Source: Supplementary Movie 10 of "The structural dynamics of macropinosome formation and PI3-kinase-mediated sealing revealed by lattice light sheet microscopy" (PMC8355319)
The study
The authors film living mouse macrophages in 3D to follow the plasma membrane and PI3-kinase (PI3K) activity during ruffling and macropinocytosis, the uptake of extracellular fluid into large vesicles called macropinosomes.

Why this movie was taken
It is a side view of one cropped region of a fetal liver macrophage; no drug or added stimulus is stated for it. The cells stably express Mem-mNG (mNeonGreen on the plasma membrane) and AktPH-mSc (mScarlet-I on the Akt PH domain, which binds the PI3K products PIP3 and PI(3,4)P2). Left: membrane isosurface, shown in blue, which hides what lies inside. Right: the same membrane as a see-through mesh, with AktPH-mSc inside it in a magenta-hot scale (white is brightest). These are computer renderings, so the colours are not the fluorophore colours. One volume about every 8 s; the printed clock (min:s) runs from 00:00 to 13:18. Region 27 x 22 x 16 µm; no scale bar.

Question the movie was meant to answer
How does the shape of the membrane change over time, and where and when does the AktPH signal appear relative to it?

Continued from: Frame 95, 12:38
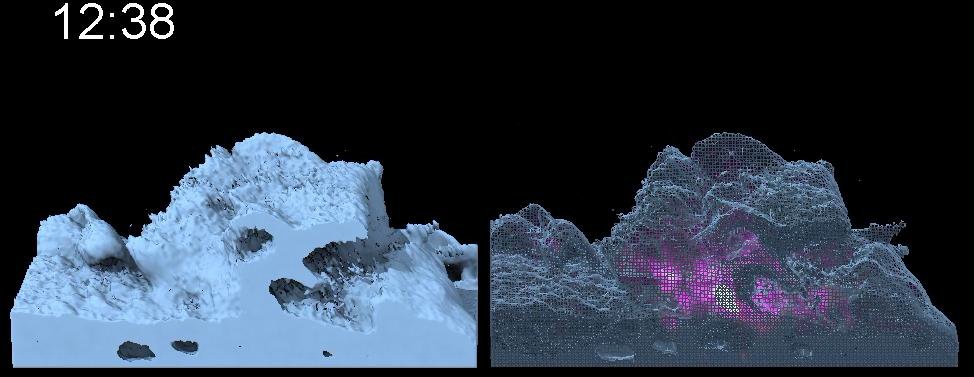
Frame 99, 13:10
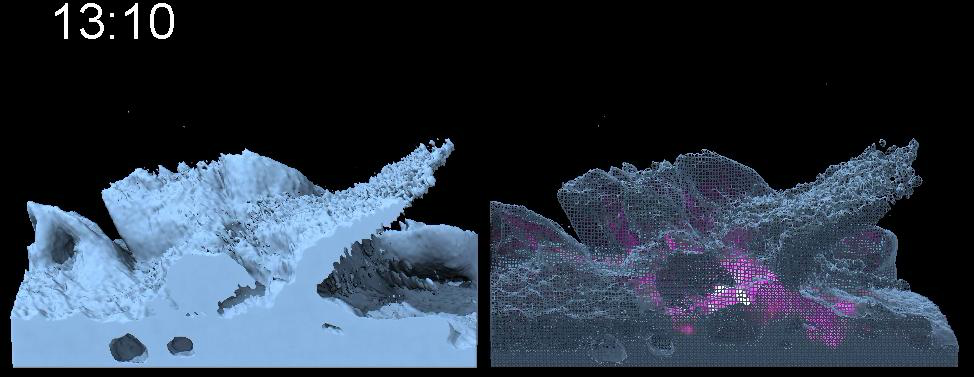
The macrophage swings its overhanging roof up into a long, slanting sheet, so the main cup opens wider while a small side branch appears to be pinched off. Within the branching recess, an inner lip extends almost to the floor by 12:46 and encloses the lower branch in the cut plane by 12:54. That pocket then shrinks to a slit by 13:10. AktPH is bright around it at 12:54–13:02, which fits a small nascent macropinosome, although collapse or leaving the plane is equally possible. The smaller upslope pocket opens to the surface by 12:54, so it was probably a fold.

The sheet lengthens with little AktPH, whereas signal stays strongest below its base and spreads downslope; from above, the downslope part is a group of small rings by 13:02, probably recent macropinosomes. On the far side of the thin region, behind the sheet, a separate broad ruffle rises with little AktPH, so ruffling also starts away from the main complex. A rounded, AktPH-poor lobe crosses the cut plane upslope at 13:10, with signal around it, though its cut surface may mask signal behind.

On the shoulder, the blunt ruffle hollows into an open cup; its AktPH brightens at 12:54–13:02, then weakens. The deep upslope cavities persist without rings, as expected for older macropinosomes.

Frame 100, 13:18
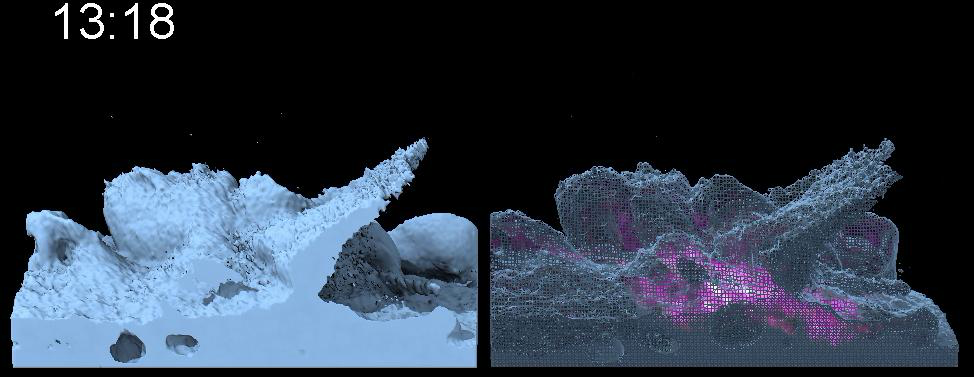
The macrophage ends the movie with its main cup still open and PI3K products spread beneath it. The long sheet tilts slightly more upright without getting taller, so its outward growth may have stalled. A curved side wall now shows behind it, giving the recess a cup-like shape rather than that of a simple overhang. AktPH extends downslope beneath the cup as a broader band with a less intense peak, while the sheet carries little. From above, the downslope end of this band consists of small rings, so part of it is probably on macropinosomes.

The slit left by the pinched-off pocket is gone from the cut face, with AktPH still nearby; a small macropinosome that collapsed or left the plane remains possible. The upslope lobe's cut surface shrinks and signal fills in around it, so masking probably explained part of the earlier gap. The shoulder cup folds inward and narrows, with weak AktPH and no visible seal. The deep cavities persist without rings.

Across the movie, AktPH is present in many ruffles, but its brightest signal lies low in the cell and largely fits macropinosomes that have recently closed; its order relative to protrusion varies.

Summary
The macrophage samples fluid by raising actin-driven ruffles, some of which form cups and close; PI3K products, reported by AktPH, appear in many ruffles and again, most brightly, on macropinosomes after uptake. Activity starts low: one AktPH-filled ruffle and a small AktPH-poor flap at 00:00 are gone by 01:44, and isolated ruffles come and go until about 04:20. A dome at 04:50 folds down by 05:06, when the authors record a macropinosome forming, and compact AktPH bodies brighten there from 05:30. Ruffling spreads down the slope by 06:27, merges by 06:59 and splits by 07:39. A large bowl opens by 08:20 and is bridged by 09:00 in the cut plane, and cups then form, reopen or collapse above a growing crowd of AktPH-bright vesicles.

Internalised fluid is best shown by AktPH rings: around deep cavities at 10:29 and 11:17–11:42 here, and, from above, in the mid-slope cluster at 07:31 and three touching rings upslope at 08:36. Individual closures remain hard to see because the crop and overlying sheets hide them. The movie ends with a tall sheet over an open cup.

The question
Membrane shape runs from flat surface through ruffles and domes to folded sheets and cups, changing within one or two volumes. AktPH appears in two settings. It fills many extending ruffles at moderate level (06:27–06:59), although later tall sheets carry little (10:21, 11:42, 13:18). Its brightest signal lies low, beneath the ruffles (05:55, 06:59, 08:12, 11:50); the authors assign it to macropinosomes after closure, and rings seen from above support this.

Timing relative to protrusion is mixed. Protrusion comes first at 02:09 and 04:42–04:50, while fold and AktPH appear together at 05:22. AktPH then drops by 02:57 while a dome still stands. After the 05:06 uptake, bright signal follows by about 25 s. Overlapping walls, 8 s sampling and the crop leave exact onset and sealing uncertain.

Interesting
AktPH becomes brightest on vesicles after ruffles close. The upslope ring cluster is bright from about 08:12 and nearly dark by 09:41, while its membrane remains, so PI3K products may last about 90 s on a new macropinosome. Earlier work in other macrophages placed the AktPH peak before or during cup closure (PMC4310286). Confidence is moderate, because closure itself is rarely resolved. Test: use fluid-phase dextran with a surface quencher, and separate PIP3 and PI(3,4)P2 probes.

New cups rise repeatedly above the vesicle crowd from about 08:20 to the end. Signalling from fresh macropinosomes might promote further ruffling, or one ruffling zone may simply leave many vesicles behind. Confidence is low. Test: track vesicles and ruffles in uncropped volumes, then inhibit PI3K acutely just after a closure.

Tall sheets extend with little AktPH (10:21, 11:42, 13:18), whereas earlier sheets are filled with it. Actin may extend late sheets without high local PI3K product. I am fairly sure of the pattern, less so of its cause, since thin sheets hold less reporter and bright vesicles set the display range. Test: add an actin or Arp2/3 marker and normalise AktPH to Mem-mNG and a cytosolic reference.

